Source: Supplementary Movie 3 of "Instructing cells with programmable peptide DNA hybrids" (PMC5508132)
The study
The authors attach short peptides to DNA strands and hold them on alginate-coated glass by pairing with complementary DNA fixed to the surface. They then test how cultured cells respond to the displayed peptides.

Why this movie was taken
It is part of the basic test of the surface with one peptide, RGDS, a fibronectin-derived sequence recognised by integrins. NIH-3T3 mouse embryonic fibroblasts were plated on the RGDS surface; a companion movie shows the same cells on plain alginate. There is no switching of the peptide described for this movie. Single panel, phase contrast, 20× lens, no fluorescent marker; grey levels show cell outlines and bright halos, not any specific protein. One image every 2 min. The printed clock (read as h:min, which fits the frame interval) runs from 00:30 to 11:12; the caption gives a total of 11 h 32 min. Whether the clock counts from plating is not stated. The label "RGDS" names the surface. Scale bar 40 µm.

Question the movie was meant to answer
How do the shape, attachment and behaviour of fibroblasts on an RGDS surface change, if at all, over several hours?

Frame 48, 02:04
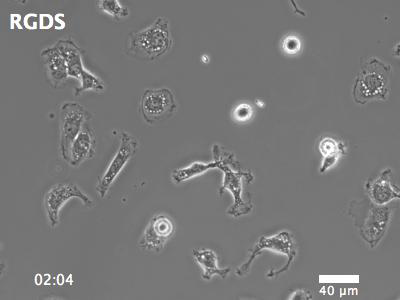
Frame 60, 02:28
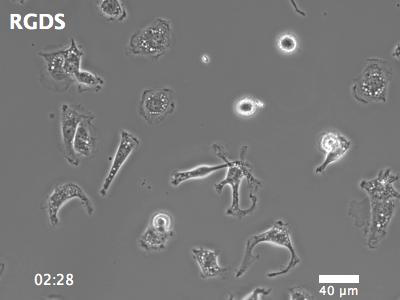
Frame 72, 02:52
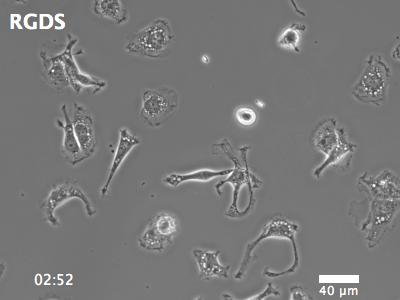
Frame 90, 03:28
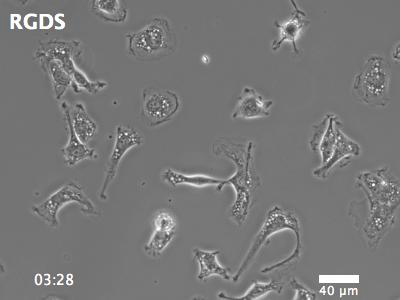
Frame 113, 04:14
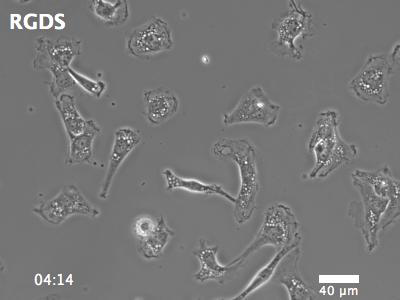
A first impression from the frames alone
Cells of different adhesion age shift from branched or taut to filled-in at about the same clock time. Seen: around 02:28-03:28 several cells are arcs, branched bodies or spiky stars. Between about 03:50 and 04:46, non-touching cells fill in: the left-hand crescent, the branched partner, the hook of the former lemon-shaped cell, and the star-shaped cell. These cells began spreading between about 00:42 and 02:52. The last isolated cell began at about 03:08 and was a broad triangle by 03:50, with little of the long branched stage. Inference: a shared change, such as matrix deposited by the cells, adsorbed serum protein or medium conditioning, may set the switch more than each cell's own spreading programme. The sample is small, and some cells become taut again later.

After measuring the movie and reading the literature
Fibroblasts fill in at scattered times
Five of ten scored fibroblasts filled in within about an hour of each other, but four had done so hours earlier and one did so two hours later after passing through the same armed stage, so the film does not show a switch shared by all cells.

First, the limits. The tests that would decide cause (staggered plating, serum-free medium, fibronectin staining around 4 h) cannot be run on this movie. One timing test came out partly against my reading and is given below.

The first reader saw several fibroblasts on RGDS, spreading from different times, fill in at about the same clock time, and suggested a shared change such as deposited matrix.

The filling is real. The left crescent goes from solidity 0.71 at 3.2 h to about 0.85 by 4.4 h, and the star from 0.80 at 3.6 h to 0.90. The branched cell smooths by eye at frames 94-112, but its solidity recovers only near 5.4 h. The hook is seen to fill but cannot be measured. The last isolated cell never had deep bays. So 5 of 5 are seen to broaden, 2 of 5 are confirmed by solidity in the window.

The field as a whole does not switch. Of ten scored cells, 5 fill at 3.8-4.7 h, 4 were broad by 1.8 h and 1 fills at 6.8 h. The round cell becomes more indented just afterwards, and a stick-shaped cell stays taut. The most telling cell starts at about 4.7-4.9 h, forms three arms with deep bays at 5.3-5.7 h, and fills at 5.9-6.8 h. A surface already changed for everyone should have spared it that stage. It touches a sister cell, and its measured solidity is noisy. Coverage rises without a step.

Shuffling the ages of the ten cells gives no significant clustering (p = 0.13). Among only the five cells that had arms, however, four fill within an hour, more than shuffling gives (p = 0.05; SD test p = 0.034), and later starters fill sooner after onset (Spearman -0.87, p = 0.054). In the same five, age is still the tighter clock (0.79 against 1.10 h). Five cells scored by eye, not blind, cannot settle this, but a weak shared influence remains possible.

No switch appears in either other RGDS movie; Movie 5 is a weak test because the peptide is removed around then.

The paper shows the average trend, star-shaped at 3 h and broad at 6 h, and reports no fibronectin fibrils on RGDS. Asynchronous spreading by smooth or concave-edged modes is already described, including for 3T3.

Seen: individual, widely scattered filling times. Inferred: variable single-cell spreading, with alignment partly from selection. Untested: any mechanism.

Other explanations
1. A shared, graded change of surface or medium that makes webbing easier with time: about 12%. For: the armed-cell clustering and shorter armed stage in later starters. Against: the late cell still arms itself after 5 h and takes 2.1 h, no faster than the star (2.1 h); Movie 1 does not fill. The paper sees no fibronectin fibrils on RGDS at 24 h, although some spotty stain is visible; non-fibrillar or adsorbed protein is untested. Culture medium contains 10% serum; not stated for this movie.
2. A sharp shared switch at about 4 h, as the reader proposed: about 3%. Against: late cell, no field step.
3. Strict age clock, fixed time after onset: about 3%. Against: ages at filling 0.4-3.8 h.
4. Neighbour contact drives filling: about 5%. For: the branched cell fills as its neighbour's stalk moves. Against: star and last cell fill alone.
5. Imaging or segmentation artefact: about 2%. Filling is plain to the eye.

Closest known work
Nearest: PMC6310885 (opened by passages): spreading of fibroblasts including 3T3 and MEF is asynchronous; 40% smooth, 60% by short lamellae separated by concave edges, large cell-to-cell variation. Same: two modes, no common clock. Differs: other substrates, mostly the first minutes to about 3 h. Left as new: only that the armed stage can last 2-4 h on this RGDS surface.
PMC4167701 (opened by passages): lamellipodia overrun earlier filopodia in rat embryonic fibroblasts. Differs: adhesion-level imaging on fibronectin.
PMC4598348 (opened by passages): very low fibronectin deposition on peptide-modified repellent surfaces. Differs: endothelial cells over days.
PMC5508132 (source, opened): average time course only. No match found for synchronous deposition-driven filling (searches 26, 33).

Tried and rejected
First wide-window segmentation merged cells and was replaced. Automatic solidity-recovery times were unusable for compact cells, the last cell, the hook and touching cells, so fill frames were scored by eye, not blind. The late cell's mask leaked after frame 188; later values discarded. Bright-halo loss as a stand-in also spreads over 0.5-4 h and beyond. Tests not possible here: staggered plating, serum-free or fresh medium, fibronectin staining before and after 4 h.

